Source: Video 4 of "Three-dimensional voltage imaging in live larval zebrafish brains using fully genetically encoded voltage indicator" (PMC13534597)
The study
The authors image neurons of live larval zebrafish (4–6 days old) in three dimensions with oblique plane microscopy, a single-objective light-sheet method, using a voltage indicator that needs no added dye.

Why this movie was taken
To display the brain volume obtained with the larva mounted at a tilt, aligned with the oblique light-sheet. The pan-neuronal HuC/elavl3 driver (QFDBD–QUAS) expresses Ace-mNeon2-Kv2.1, a green membrane indicator targeted to cell bodies, shown in grey; it dims when a neuron fires. Larvae were paralysed with pancuronium and kept in 20 mM PTZ, which raises neuronal activity. Single panel, labelled Plane # 1 to Plane # 25: successive frames appear to be different planes, not time points. Volumes have 25 planes, up to about 3–5 µm apart, taken at up to 200 volumes per second. No clock is printed. Scale bar 50 µm.

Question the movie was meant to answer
Which parts of the brain are covered in each plane, and how clearly can labelled cells be distinguished?

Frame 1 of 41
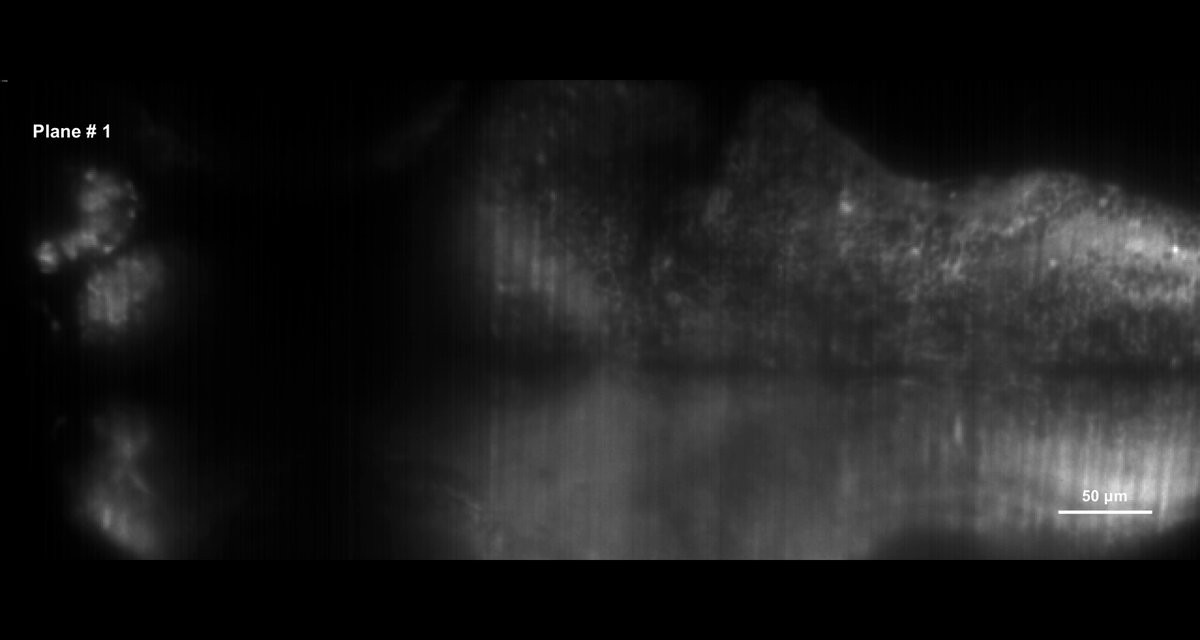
The system is the brain of a larval zebrafish, in which the elavl3 driver makes neurons produce Ace-mNeon2-Kv2.1. The indicator's rhodopsin domain senses membrane voltage and, when a neuron depolarises, quenches the attached mNeon by energy transfer, so firing appears as dimming. The Kv2.1 motif holds it mainly at the soma and proximal dendrites, which should keep densely packed neurons from blurring together through their neurites. PTZ blocks GABA-A receptors, weakening inhibition and pushing circuits toward hyperexcitability, while pancuronium blocks the neuromuscular junction so this activity cannot move the body. The series steps through depth, asking which regions and cells can be reached; brightness differences between planes therefore cannot be read as voltage.

In Plane 1, indicator-bearing tissue lies on both sides of a dark midline. Small paired clusters at one end are probably olfactory tissue, which would make that end rostral and the broad mass at the other end midbrain and hindbrain. The dark gap between them, about 150 µm long in both hemispheres, is probably not free of neurons: in a confocal stack from the same study, labelled forebrain continues behind the olfactory bulb at this level. In other larvae lit from the side, the eyes shadow the ventral telencephalon (PMC13541626), and the same may happen here. One half of the caudal brain shows fine grain and scattered bright spots, some likely somata, while the opposite half is a diffuse haze, probably out-of-focus light and scattering, so its cells cannot be separated.

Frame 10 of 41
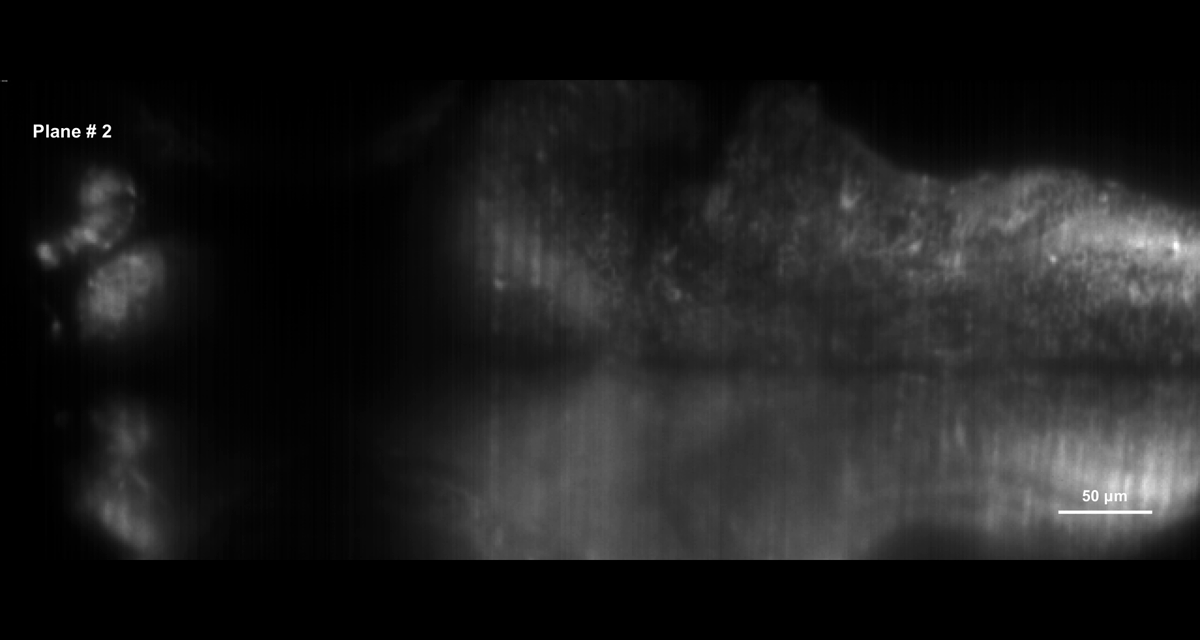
The section has moved one plane deeper into the stack or shallower, to Plane 2, and it passes through nearly the same tissue, so the differences are anatomical rather than neural activity. In the better-resolved caudal half, probably hindbrain, a few dark-centred rings roughly 7 µm across now stand out beside the bright lateral band. That is the size of a larval neuronal soma, and the pattern fits a membrane indicator outlining a cell around its unlabelled nucleus. Several bright spots persist from Plane 1, as expected if the 3–5 µm step is smaller than a cell body, so one neuron can appear in both planes. The brightest band shows less cellular grain; it may be neuropil still carrying some indicator, or packed somata blurred together.

Rostrally, one presumed olfactory cluster has a crisper, more compact outline. The gap behind it stays dark, and the opposite caudal half is still too hazy to separate cells.

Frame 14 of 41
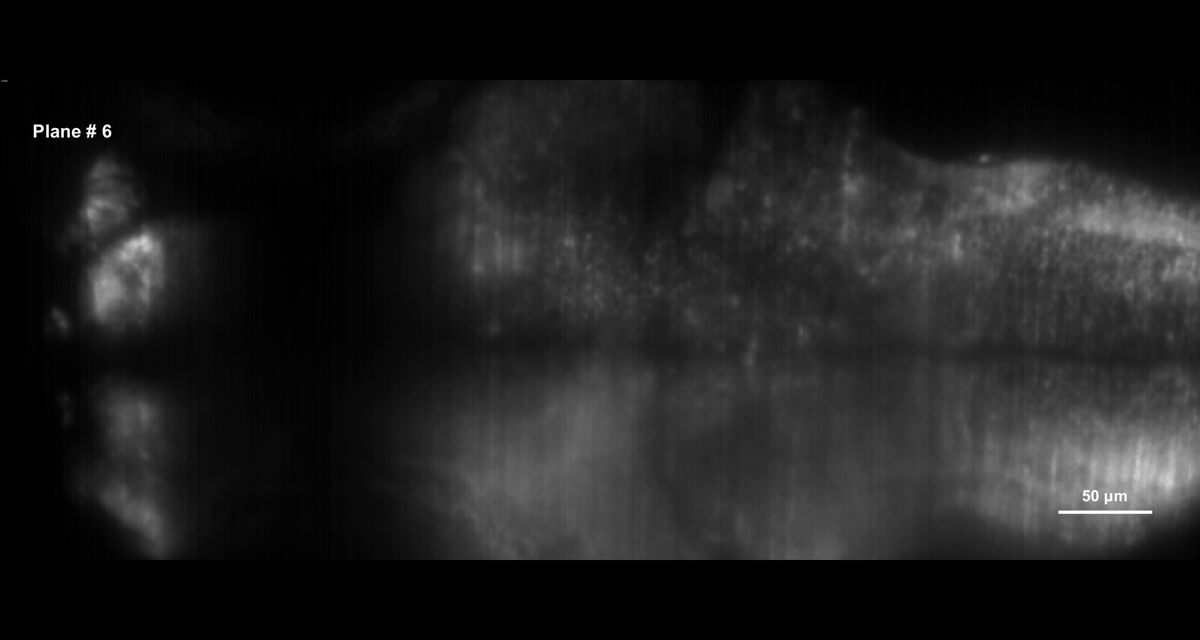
Across Planes 2 to 6 the section moves through the hindbrain's layered arrangement of cell bodies and fibres. One neuron beside the bright lateral band shows this: its membrane ring, roughly 8–9 µm across, is clear in Planes 2–4 and gone by Plane 6, about what one soma should span at steps of 3–5 µm. Other small rings appear lateral to the band in Planes 3–5, so individual cells can be separated on both sides of it.

The band itself persists and becomes smoother while its bright spots drop out, and ring-like grain stays on its flanks. This favours neuropil over packed somata, which would mean the Kv2.1 motif enriches the indicator at somata without fully excluding it from neurites, though blur could still hide cells.

In the presumed midbrain, former haze now breaks into soma-sized points reaching toward the midline. One presumed olfactory cluster brightens in patches as its neighbour narrows, as sectioning at a new level would produce. The opposite half remains mostly unresolved.

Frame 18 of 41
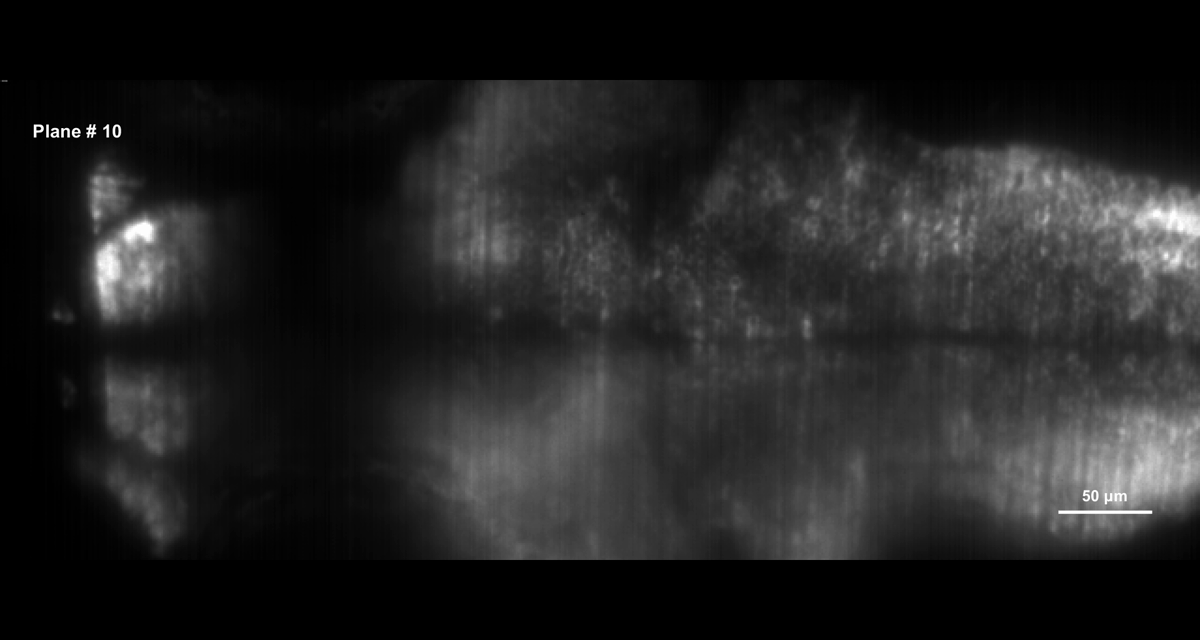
Across Planes 6 to 10 the section leaves much of the hindbrain's presumed neuropil and enters a layer of packed cell bodies. The smooth lateral band thins from its rostral end and stays bright only near the caudal edge, while fine dark-centred, ring-like grain spreads over the ground it occupied. A fibre tract or neuropil leaving a tilted section would retreat in this way. The remaining caudal part turns mottled from Plane 8, so bright somata may lie in or over it, and the neuropil reading is less secure there.

Beaded mediolateral rows in the hindbrain, clearest in Planes 8–9, could be radial columns of somata or neurites, but light-sheet striping runs the same way.

Small spots now appear just across the midline, so cells become partly separable there, though the lateral part of that half stays hazy. Rostrally, the larger medial cluster becomes rounded and sharply separated from its lateral neighbour, probably olfactory bulb beside olfactory epithelium.

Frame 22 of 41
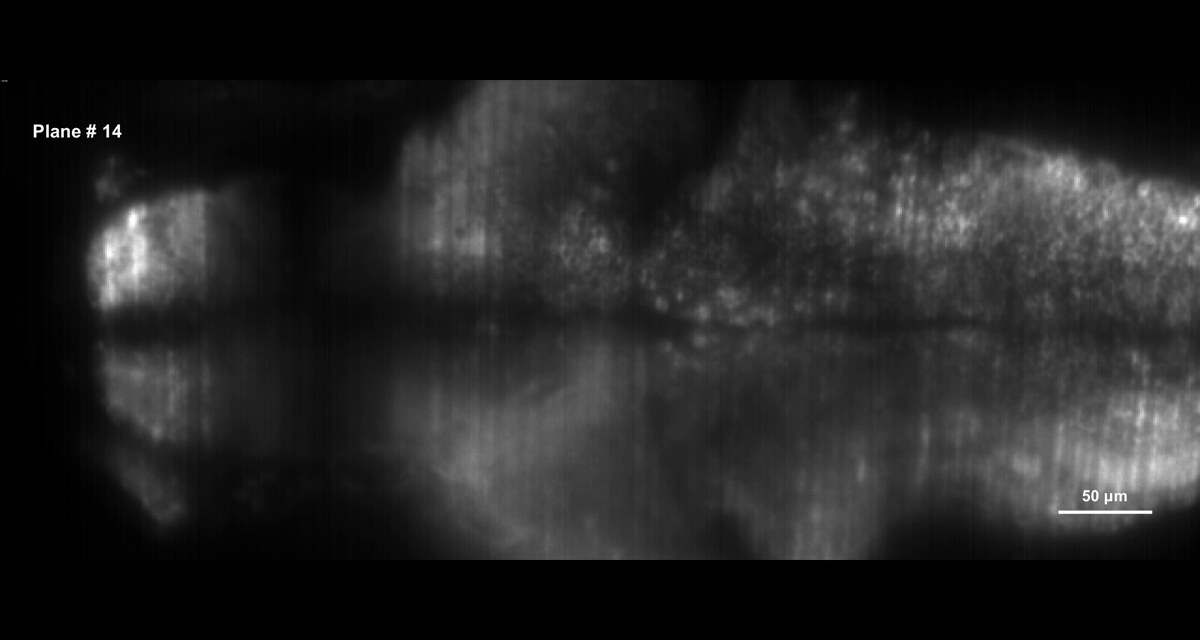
The section leaves the presumed olfactory epithelium and shows more of the forebrain. Between Planes 10 and 14 the lateral rostral cluster shrinks to a faint remnant, while a dimmer, finely grained region, probably telencephalon, appears behind the rounded olfactory bulb. In Planes 13–14 a brightness step crosses this tissue as a straight line at nearly the same level in both hemispheres, parallel to the light-sheet stripes. Such a step is probably set by illumination, so part of the apparent growth may be telencephalon coming out of shadow. Bright patches in the bulb contract or change shape; they could be glomerular neuropil or packed somata, since few outlines are resolved. In the study's confocal stack, imaged downward from the dorsal surface, olfactory epithelium appears only at ventral levels, so this stack is probably moving dorsally.

The hindbrain fits that direction: the last bright caudal band dwindles to scattered spots and ring-like grain fills the lateral margin, supporting a passage from neuropil into cell bodies.

Near the midbrain–hindbrain junction, dark-centred rings are clearest in Planes 12–13, and by Plane 14 bright somata cluster beside the midline. Cells there can be distinguished, whereas the opposite half shows only sparse spots near the midline and caudally.

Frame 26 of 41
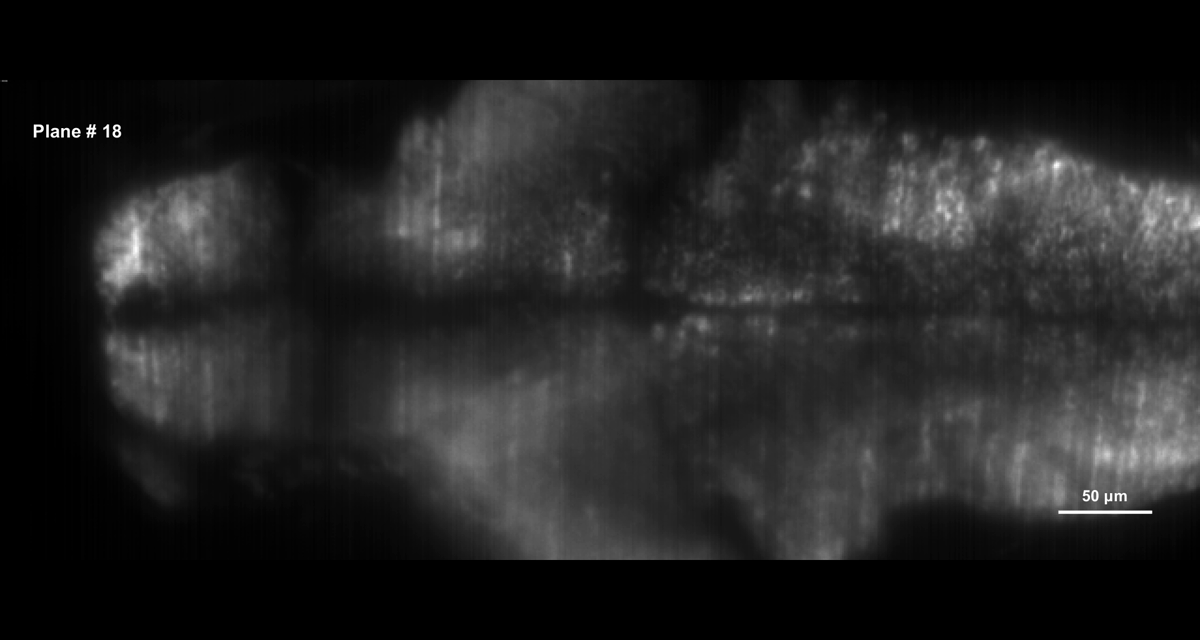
The section passes from the olfactory bulb into more of the telencephalon while the hindbrain's neurons resolve into distinct groups. Across Planes 14–18 the bright rostral patch contracts as finely grained tissue broadens behind it in both hemispheres. The dark gap behind the forebrain shrinks on the better-resolved side from about 45 to 15 µm, leaving a narrow transverse cleft. The study's confocal stack has a similar cleft behind the telencephalon, so this remainder is probably a true border, whereas the wider gap was probably mostly shadow. The neighbouring lateral remnant vanishes on the better-resolved side. A rounded unlabelled pocket sharpens between the hemispheres, probably interhemispheric or ventricular space without neurons. All this fits dorsal movement.

In the rostral hindbrain, the loose cluster beside the midline narrows into a nearly single-file row, with a few matching spots opposite. These are probably neurons bordering the midline or ventricle, since elavl3 marks differentiating neurons rather than progenitors. Lateral somata stand out best at the rostrolateral margin, while medial tissue is dimmer and finer-grained. The opposite hindbrain's broad lateral glow fades into streaks, perhaps neuropil leaving the plane later because the head is rolled, but its cells remain mostly inseparable.

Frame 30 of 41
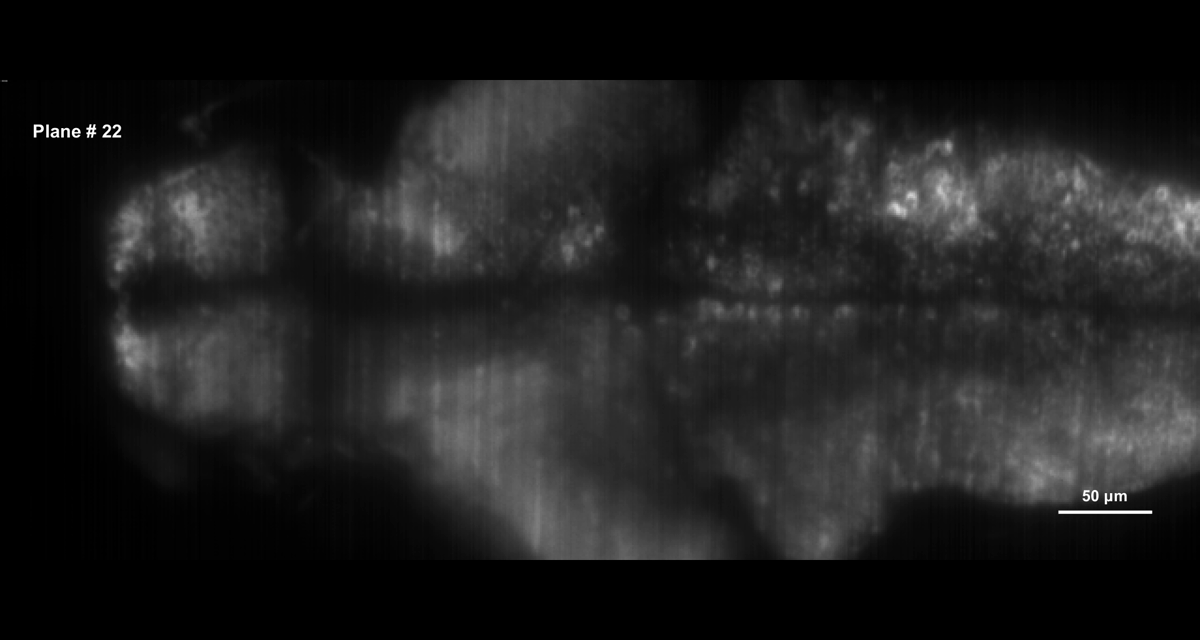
The section leaves the compact bright tissue of the presumed olfactory bulb and cuts neurons that are easier to separate. Across Planes 18–22 the bulb's bright bar breaks into soma-sized grains, probably as neuropil gives way to cell bodies. A telencephalic patch behind it sharpens and shows a dark centre by Planes 21–22. The patch is several cells wide, so it is probably neuropil with a labelled soma in it, its nucleus dark; the study's confocal stack shows many such dark-centred cells in bright telencephalic neuropil. The opposite bulb gains its own compact patch only now, which fits a rolled head in which matching structures enter at different planes. The unlabelled interhemispheric space also lengthens caudally.

In the hindbrain, the midline row loosens into scattered somata while a beaded row sharpens just across the midline. The two rows lie so close together that roll alone may not explain the delay; they could be separate groups. A lateral cluster resolves into several dark-centred rings, as does a small caudal midbrain group, while tissue between the midline and lateral clusters dims, probably neuropil or sparser labelling. The opposite lateral hindbrain remains inseparable.

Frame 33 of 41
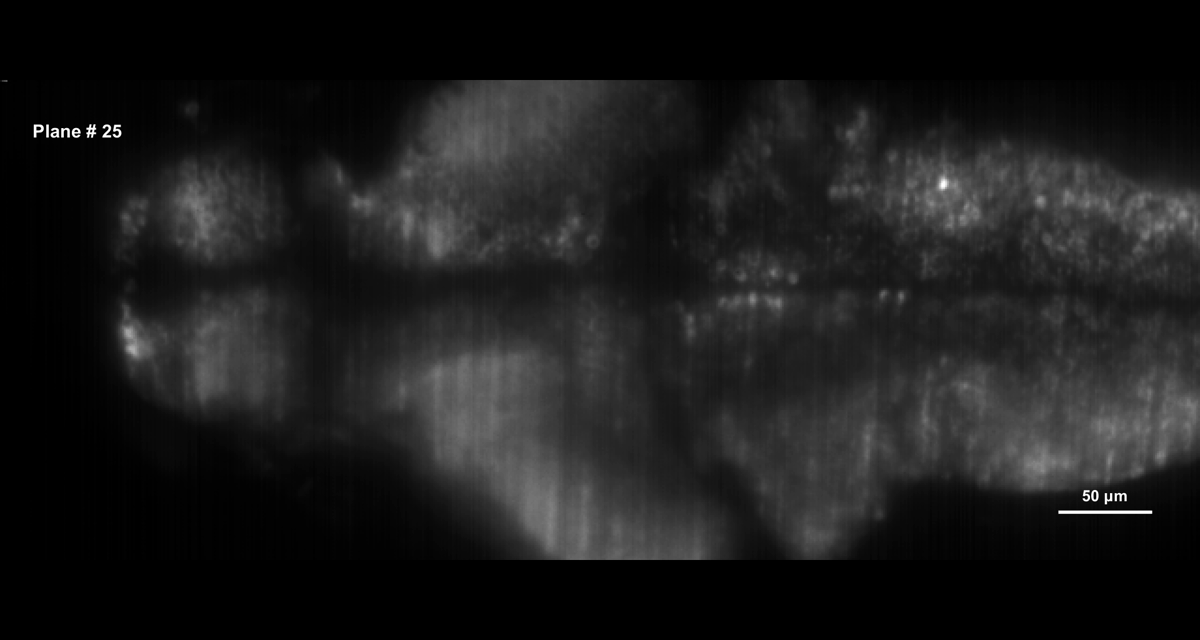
The section reaches Plane 25, the last labelled plane, as the presumed olfactory bulb runs out and the midbrain shows its layers. On the better-resolved side, the bulb shrinks to a few soma-sized grains, and an unlabelled gap widens behind it; the opposite bulb keeps a compact bright patch, consistent with a rolled head. The telencephalic patch spreads into fine grain and loses its single dark centre.

In the midbrain, smooth bright tissue lies laterally and fine grain medially, as in the optic tectum, where retinal axons meet tectal dendrites in a neuropil outside a layer of cell bodies. The opposite side's smooth wedge is probably also tectal neuropil, so its lack of visible cells is not only blur.

In the rostral hindbrain, dark-centred somata lie directly opposite a shortened row across the midline, with two isolated cells farther caudally, which favours a matched bilateral population. The lateral ring cluster gives way to finer grain, probably smaller or more tightly packed neurons. Two very bright spots appear, one in the caudal hindbrain in Planes 23–24 and one in this lateral cluster in Plane 25. Each is about 4 µm wide, less than a soma, so indicator aggregates or small bright profiles are more likely than whole cells; neither can be read as firing.

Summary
In this larval brain, elavl3-driven neurons carry Ace-mNeon2-Kv2.1, whose fluorescence falls when the membrane depolarises. PTZ weakens GABA-A inhibition, and pancuronium prevents movement. The movie steps through depth rather than time, so it shows where these neurons lie but not their firing or response to PTZ; with no clock, positions are given as planes.

Planes 1–6 (frames 1–14) cut the presumed olfactory tissue, midbrain and hindbrain, where a smooth lateral band is probably neuropil. By Plane 14 (frame 22), cell bodies replace most of that band and dimmer telencephalon appears behind the presumed bulb. By Plane 18 (frame 26), the telencephalon ends at a narrow cleft and a row of somata borders the hindbrain midline. By Plane 25 (frame 33), the bulb has dwindled, the midbrain shows smooth lateral and grainy medial zones like the optic tectum, and dark-centred somata face a row across the hindbrain midline. No direction is marked, but the order reverses that of the study's confocal stack, imaged downward from the dorsal surface, so the series probably moves dorsally. The midline shifts sideways by nearly 40 µm across the stack, as a rolled head or uncorrected oblique scanning would produce.

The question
The movie answers this partly. Coverage is clear in outline: presumed olfactory tissue, midbrain and hindbrain appear from Plane 1, and telencephalon becomes substantial from about Plane 14 (frames 1, 14, 22). Forebrain behind the bulb is dark in the early planes, probably because the eye shadows it, as reported in other side-lit larvae (PMC13541626), so its darkness does not mean neurons are absent. Region names are my inference, aided by the confocal stack, as no landmarks are labelled.

Cell separation depends on location. Individual somata are distinct in the better-resolved hindbrain, at the midbrain–hindbrain junction and along the midline, best in Planes 12–25 (frames 22, 26, 33). Packed hindbrain and telencephalic neurons appear mainly as grain. Most of the opposite half remains haze or streaks, so its tissue is covered but its cells are not separable; part of its smooth midbrain is probably tectal neuropil with few somata. Visible outlines do not show whether voltage signals can be separated.

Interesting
1. Neurons line both sides of the rostral hindbrain midline in short rows, with two isolated cells farther caudally (Planes 14–25). They may be a repeated, bilaterally matched population. I am confident of the rows but unsure of identity or matching. Registration to a brain atlas, with transmitter or segment markers in several larvae, would test this.

2. The hindbrain's smooth lateral band stays bright through the early planes, then gives way to soma-like grain, and the presumed tectal neuropil is bright too. Neurites may retain indicator despite the Kv2.1 motif, adding shared signal to nearby somata. The confocal stack shows similar smooth zones beside outlined somata, so confidence is fairly good that this is neuropil, though blur could hide some cells. Co-labelling nuclei and synapses, and comparing with untargeted Ace-mNeon2, would test it.

3. Some sources far outshine their neighbours, including a caudal hindbrain spot in Planes 23–24 and a lateral one in Plane 25. Both are about 4 µm wide, against 7–9 µm for a resolved soma, so indicator aggregates or small bright profiles are likelier than whole cells. Other, soma-sized bright cells may reflect uneven QUAS expression or maturity, and recordings might then favour them. Uneven brightness is clear, but its cause is not. A nuclear reporter under the same driver, repeat imaging and high-resolution confocal microscopy would distinguish these explanations.

